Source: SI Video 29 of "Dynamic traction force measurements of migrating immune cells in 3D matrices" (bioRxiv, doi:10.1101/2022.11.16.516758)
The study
The authors develop software (Saenopy) that measures how cells deform the 3D fibre gel around them and calculates the forces involved. They apply it to natural killer cells, axon growth cones, liver fibroblasts and intestinal organoids.

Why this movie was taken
It is the organoid test case. An organoid grown from small-intestinal crypts of a C57BL/6J mouse is embedded in 1.2 mg/ml collagen type I. The view is a 3D rendering of one confocal reflection image stack (738 × 738 × 100 µm), ridge-filtered to highlight the collagen fibres; the paper gives no separate colour code. Organoids were also stained with calcein, but the caption does not mention that channel here. Stacks are 20 min apart, and a clock is printed at top left. After about 24 h, cytochalasin D (10 µM) and 0.1% Triton X-100 are added to obtain a reference state. The full time-lapse is followed by a back-and-forth replay of two images, one from before and one from after this treatment, so time is not continuous there. There is no stated scale bar.

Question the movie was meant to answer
Do the organoid and the surrounding collagen fibres change over time and after the drug treatment, and if so, how and where?

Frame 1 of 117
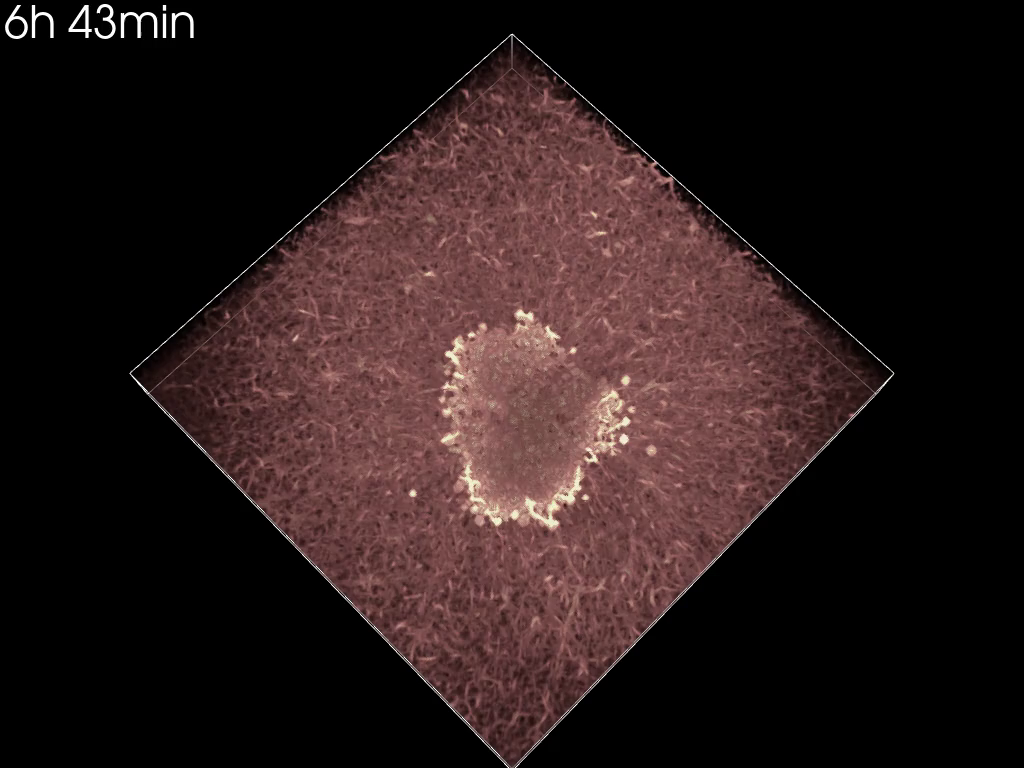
The system is a crypt-derived intestinal epithelium coupled to a collagen I network. In such organoids, stem and Paneth cells and their differentiating progeny normally form a closed sheet, with apical surfaces facing a lumen and basal surfaces facing the matrix. Basal cells can grip collagen through integrins, and actomyosin contraction then pulls the fibres inward. Because collagen stiffens and aligns under tension, such pulls can travel far through the gel. The experiment follows that deformation over about a day. Cytochalasin D, which disrupts actin filaments, and Triton, which dissolves membranes, then remove the cells' force, so any fibre recoil reveals elastically stored tension, while displacement that persists points to lasting remodelling.

At 6 h 43 min the organoid is a compact, slightly irregular mass, roughly a quarter of a millimetre across judging by the stack width. Strongly reflecting rounded bodies crowd its margin, probably peripheral, extruded or dying cells, which reflection alone cannot distinguish. Much of the distant collagen is randomly oriented, but fibres beside the lobe with the densest cluster of these bodies already run radially outward. This suggests that traction has begun there, though alignment from gel casting remains possible until the fibres are seen to move.

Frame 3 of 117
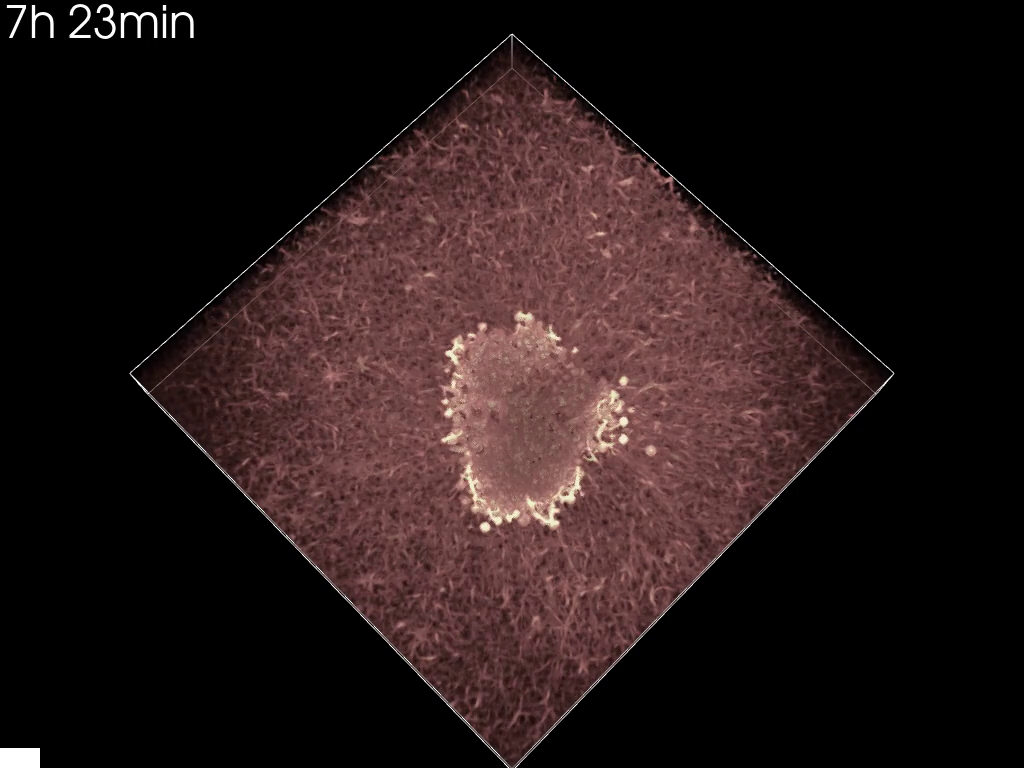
The organoid is already contracting the gel, and from all sides at once. Over these 40 minutes the collagen just outside the epithelium moves inward by about 1.2 to 1.6 µm on every flank, and by roughly half as much toward most of the gel's edges. A movement that points at the organoid and fades with distance fits traction; drift of the whole gel would do neither. Cells all around the margin are therefore probably pulling, through actomyosin acting on integrin-bound fibres, although the shift is too small to change the outline visibly. The radial fibres beside the lobe with the densest cluster stay aligned and probably carry some of this tension, even if casting set part of their direction.

The faster activity is among the rounded bodies. One becomes prominent at the organoid's lower margin by 7 h 03 min and remains, while a lone body in the collagen and a small one near the lower margin are gone by 7 h 23 min. Cells rounding up or being shed, and dead ones breaking apart, would fit this turnover; intestinal epithelium elsewhere sheds cells continually. However, a body moving in depth or changing its reflectivity would look the same. Either way, these local changes leave the collagen around them without a visible lasting distortion, so they need not reflect traction.

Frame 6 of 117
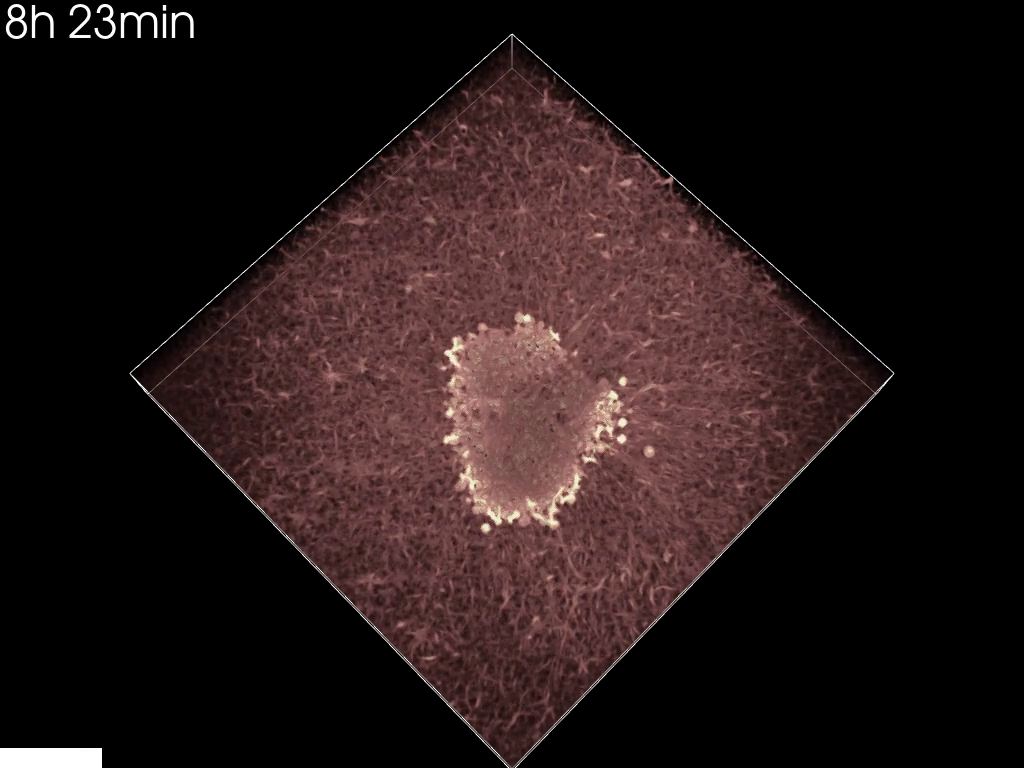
The organoid keeps pulling on the collagen around its whole margin. Over this hour the gel beside the cluster, the upper lobe and the opposite flank moves inward by a further 1 µm or slightly more, and the gel under the organoid by somewhat less. The total since 6 h 43 min is about 2.4 µm, and the rate has fallen from about 2 to about 1 µm per hour, as expected if collagen stiffens while actomyosin draws it in. The body sitting apart in the gel beside the cluster moves inward by about 2 µm. The whole gel drifts by less than half a micrometre, so this is traction.

Fibres running outward from the notch, between the upper lobe and the lobe with the densest cluster, become straighter and more distinct. The gel moves inward there no more than elsewhere, so their recruitment probably reflects where they lie, between two pulling lobes, rather than a stronger local pull. This favours active alignment over casting at the notch.

A small round body in the notch dims and becomes slightly elongated from about 8 h, as would a cell changing shape, breaking down or losing reflectivity.

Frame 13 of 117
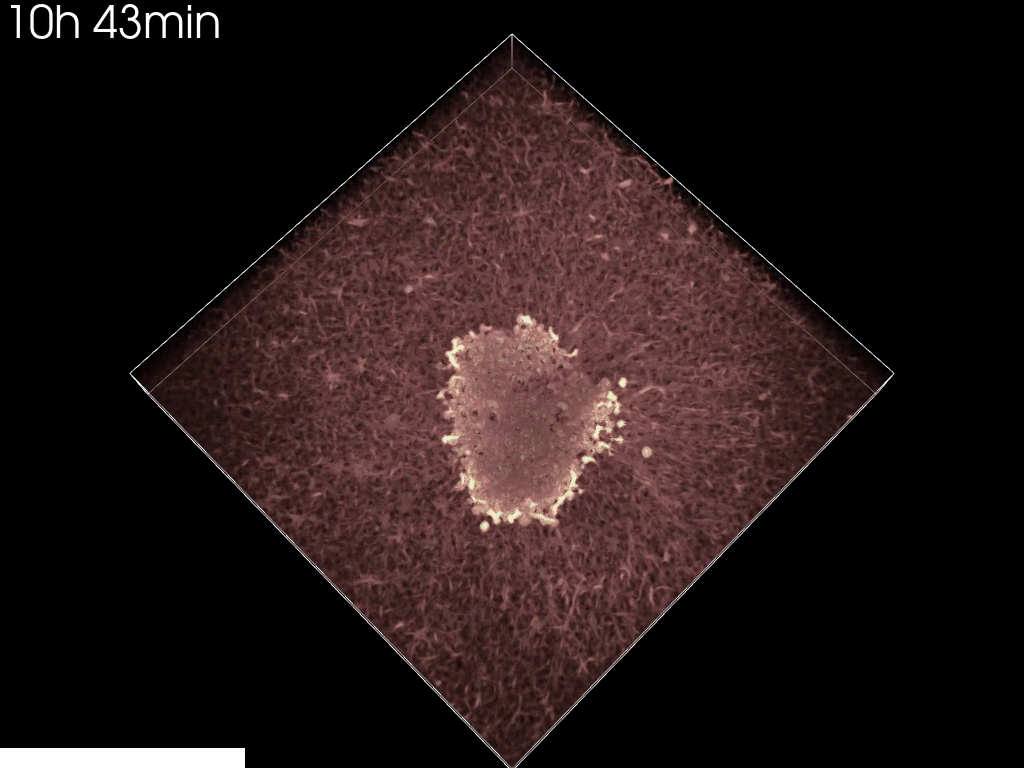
The organoid pauses, then resumes pulling, and its margin becomes more protrusive. Until about 9 h 43 min the surrounding collagen shows almost no further net convergence. Over the next hour it moves inward again by about 1 µm beside the cluster, beneath the organoid and, slightly less, over the upper lobe, but not on the opposite flank. The lone body beside the cluster travels about 3.5 µm toward the epithelium over the whole 140 minutes, more than the gel beyond it. Such pauses need not mean fatigue of the tissue: glioblastoma spheroids in collagen also rest for about 2 h after a fast initial contraction (PMC7192581).

At the notch side of the upper lobe, the small body that had dimmed lengthens outward by about 9 h and is joined to the lobe by 9 h 43 min, making a short, bright projection that persists. A marginal cell that changes from a rounded to an extended shape, with actin-driven protrusion making new adhesions to the fibres straightened there, would explain this. Several rounded marginal bodies also give way to irregular or pointed shapes, beside the cluster and on the opposite flank; cells spreading could do this, and so could fragmenting dead cells.

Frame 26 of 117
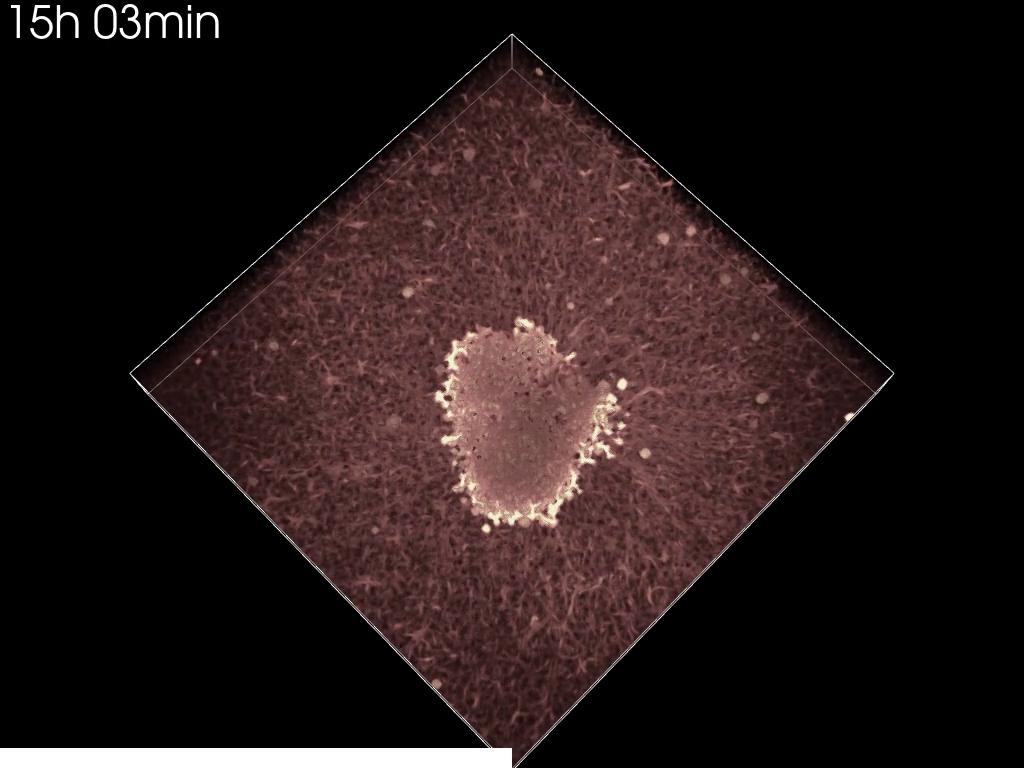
The organoid takes up about another micrometre of collagen and then holds. The gel near the epithelium moves inward by roughly 1 µm until about 11 h 43 min, and then hardly moves relative to the organoid until after 14 h. Contractile force and the resistance of the stretched network are probably close to balance in this second pause. Meanwhile the whole gel drifts by about 3 µm. That drift accounts for much of the lone body's 2 µm approach to the epithelium, so the body no longer gives a clean reading of traction.

Around the notch, fibres become more radially aligned than at 10 h 43 min, although the gel is nearly still for much of this time. Collagen fibres could reorient slowly under a steady load, and the notch projection, which persists, may help to hold them. Alignment beside the cluster does not increase.

Marginal cells remain active while the outline stays nearly constant. The cluster becomes more jagged, and a marginal body becomes prominent on the opposite flank from about 11 h.

Cell-sized round bodies also gradually become visible throughout the gel, far from the organoid, and stay in place relative to the fibres. They are probably stray cells or remnants changing reflectivity; no migration out of the organoid is seen.

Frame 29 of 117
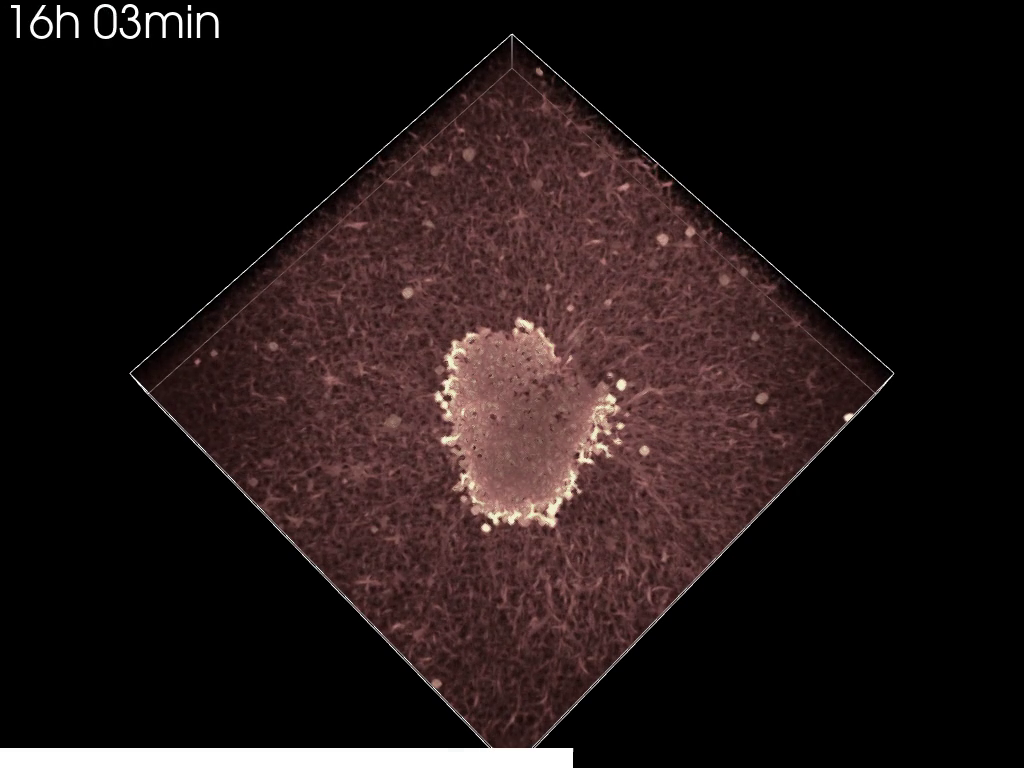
The organoid starts to pull again after its pause, unevenly. In this hour the gel moves inward by about 1 µm around the notch, over the upper lobe and beneath the organoid, but by less than half a micrometre beside the cluster and on the opposite flank. A body embedded just beyond the upper lobe's notch side moves inward by perhaps 3 µm, part of which is shared gel drift. So the notch takes part in the contraction, but it is not the only contractile site.

The lone body beside the cluster jumps 4 to 5 µm along the margin toward the notch in a single 20-minute step, by 15 h 23 min, and then holds. The fibres around it do not make this step, so it is more likely the body itself shifting, or a different depth of it becoming visible, than a pull on the gel.

The notch projection thins and dims between 15 h 23 min and 16 h 03 min, while fibres fanning out beside it remain aligned. Actomyosin retraction of an attached protrusion would fit the inward movement there; loss of adhesion or movement in depth could also explain its fading. The rest of the organoid's outline hardly changes.

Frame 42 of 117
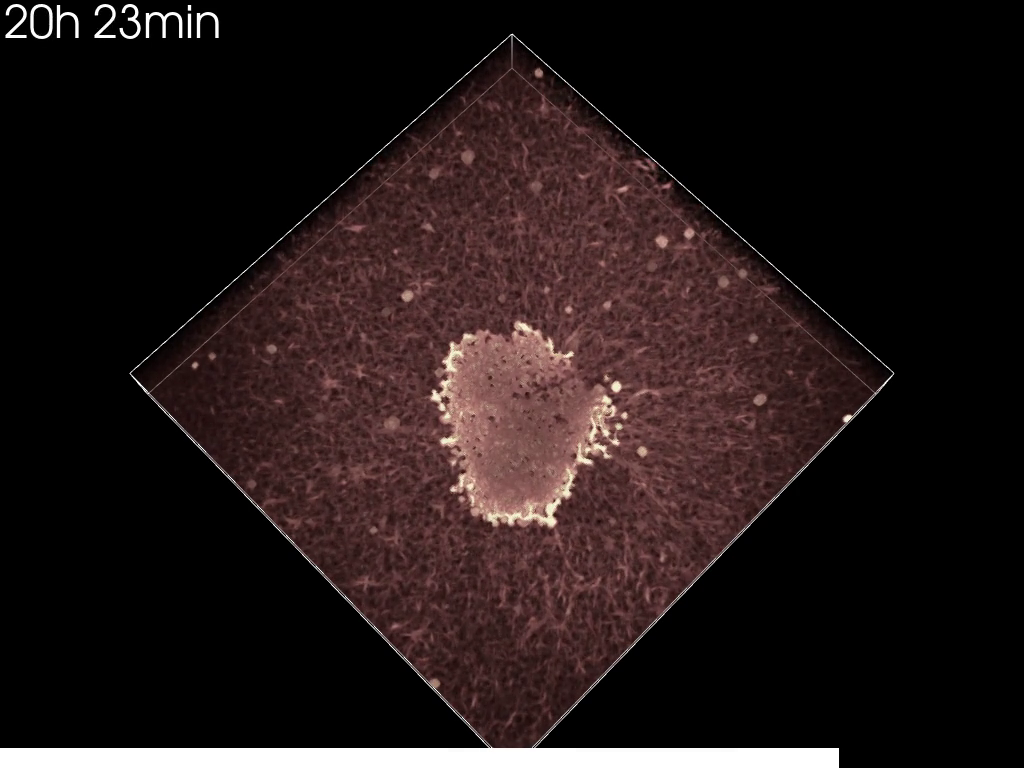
The organoid draws in more collagen and then reaches a plateau. Between 16 h and about 18 h 23 min the surrounding gel moves inward by a further 1 to 1.5 µm on average, by over 2 µm at the notch, about as much beneath the organoid, and very little on the opposite flank. It then barely changes to 20 h 23 min. By now the collagen beside the epithelium stands about 6 µm further in than at 6 h 43 min, averaged around the margin. Contraction has thus come in bouts separated by pauses, on top of a slow drift of the whole gel.

The notch projection that had dimmed re-forms by about 17 h as a bright, pointed extension and persists. A cell repeatedly extending along aligned collagen, driven by actin assembly and anchored by integrins, would fit this cycle, although movement in depth could contribute. Its return falls within the renewed bout of pull at the notch, which suggests that it may take part in it.

Across the notch, the bright body at the cluster's tip moves about 7 µm toward the epithelium, mostly by 18 h 23 min. The gel beside it moves much less, so this is probably strong local pull or the cell itself moving.

A rounded body at the lower margin vanishes by 17 h 23 min, probably through breakdown or movement in depth, leaving no visible fibre recoil.

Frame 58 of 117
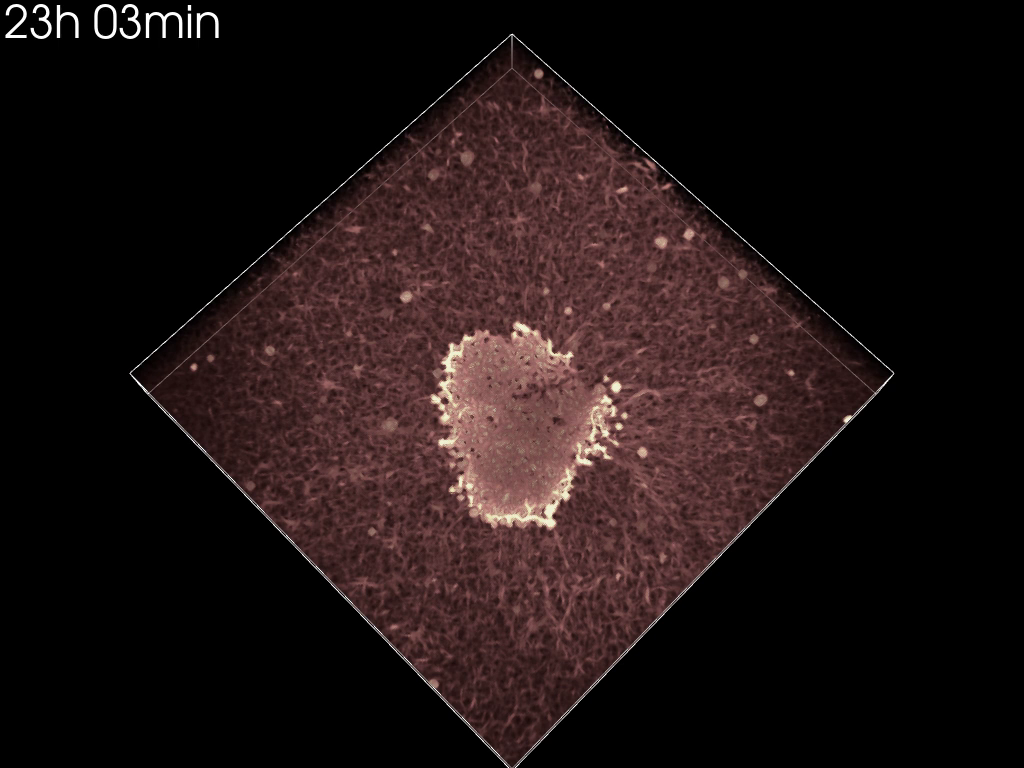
The organoid holds the gel in a mechanical plateau and may slacken slightly by the end. Fibres still radiate from the notch and the cluster, but the collagen converges no further. By 23 h 03 min the gel beside the cluster and on the opposite flank has moved outward by about 1 µm, while the gel over the upper lobe and beneath the organoid holds its place. This outward shift does not fade toward the gel's edges as released traction should, so it may partly be a movement of the gel. A near balance between actomyosin pull and elastic resistance would explain the plateau, but a deformation that had become permanent would look equally steady.

The notch projection persists without another retraction, so its attachment is probably stable. Three small bodies beside the cluster, all already faintly visible at 20 h 23 min, brighten together around 21 h 23 min; the one nearest the tip then dims again. A shared change in reflectivity or focus explains this better than newly rounded cells.

The clock stops at 23 h 03 min, and this view is the pre-treatment image of the replay. It shows no drug response, so whether the alignment is held by cell force remains untested.

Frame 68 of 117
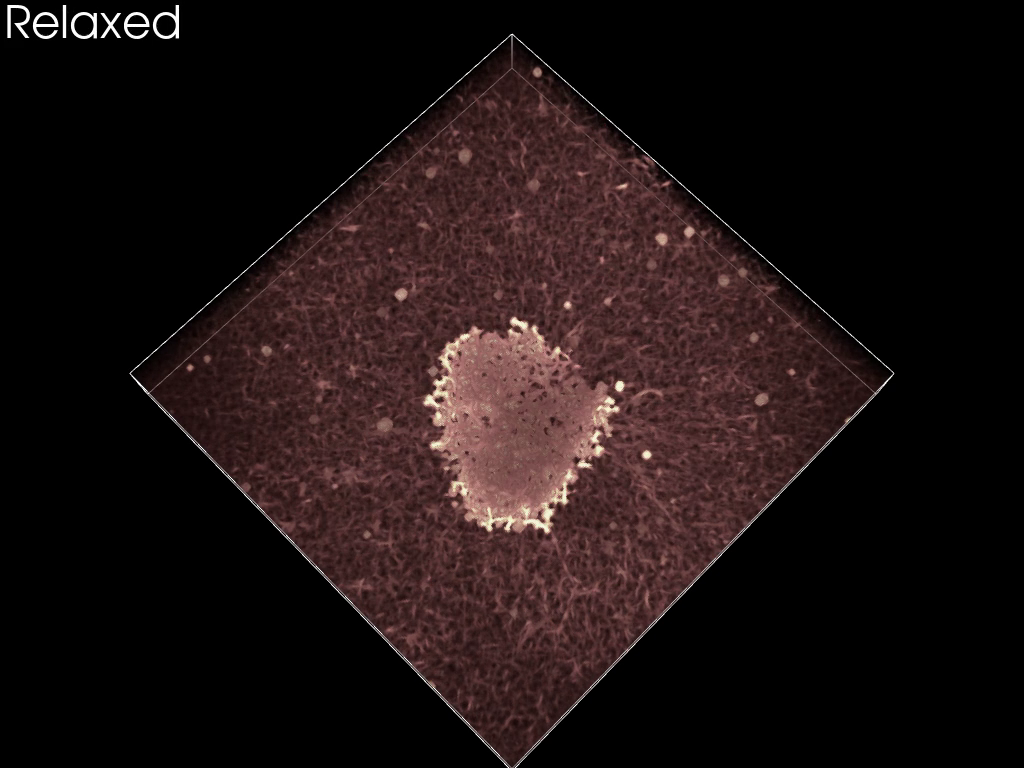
The organoid has lost its grip, and the collagen springs back outward on every side. In the relaxed state after cytochalasin D and Triton, embedded bodies near the organoid sit roughly 6 to 9 µm further out, including the lone one by the cluster. Those near the gel's edges move only about 1 to 5 µm. Displacement that points away from the organoid and fades with distance is recoil, not drift.

Averaged around the organoid, the gel returns by about 5.5 µm, close to the 6 µm or so it had been drawn in since 6 h 43 min. Most of that slow contraction was therefore stored elastically, and cell force, presumably actomyosin, was holding it. The opposite flank also recoils, although it had converged least during the recording, so some tension there may predate the movie.

The organoid's margin widens with the gel, though swelling of permeabilised tissue could add to this. The notch projection and the small bodies beside the cluster are lost, probably through actin collapse and lysis. Radial alignment beside the cluster weakens by about a third, so force maintained part of it. At the notch, fibres keep most of the alignment they gained during the recording. Lasting rearrangement could do that: uncrosslinked collagen I stretched by more than about 10% keeps its imposed alignment (PMC2691583), although the strain here is not measured.

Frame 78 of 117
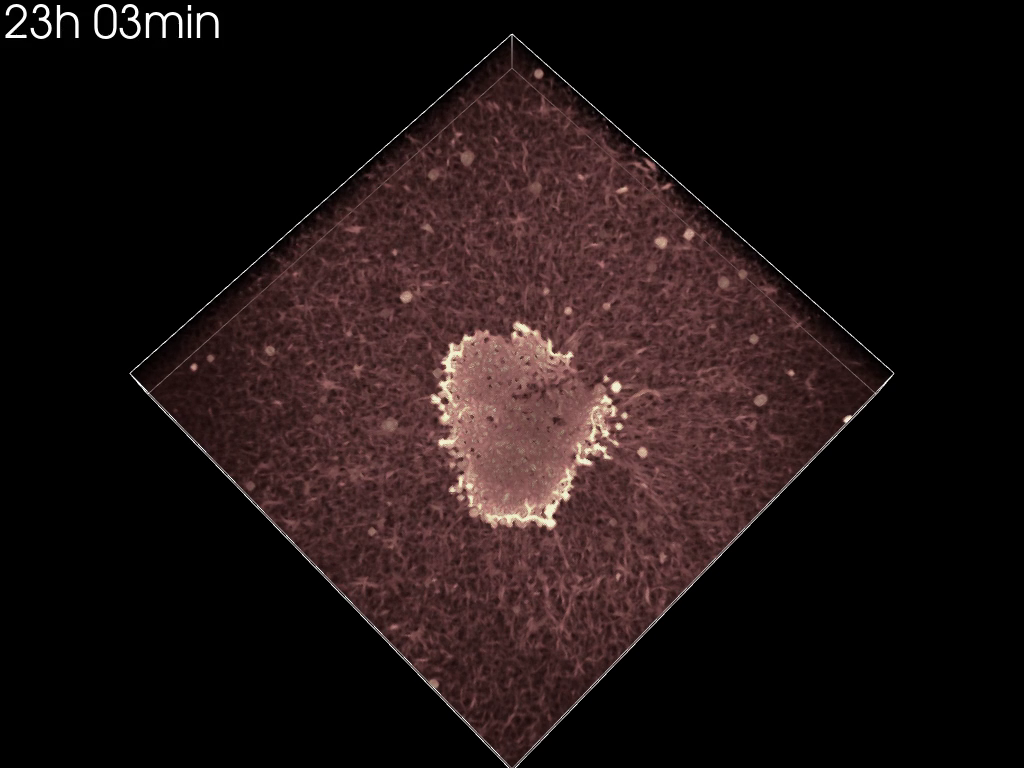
The organoid has not recovered its grip. The replay returns to the living, tensed state at 23 h 03 min, so this is the relaxation shown in reverse. Compared with the relaxed state, the epithelium holds nearby embedded bodies roughly 6 to 9 µm further in around the margin, and the margin itself is drawn in by about 4 to 10 µm. It is therefore about 5% narrower, with collagen and margin displaced together, as expected if cell adhesions bind them. Displacement falls to a few micrometres toward the gel's edges.

Tense collagen fibres fan out more densely from the notch and cluster than on the opposite flank, although inward displacement is at least as large there. Visible alignment is thus a poor measure of pull; it probably also reflects local fibre history and cell protrusions.

Swelling of permeabilised tissue could have pushed the gel as well as widened the margin. However, the difference between the two states is about as large as the inward movement built up during the recording, so swelling need not contribute much.

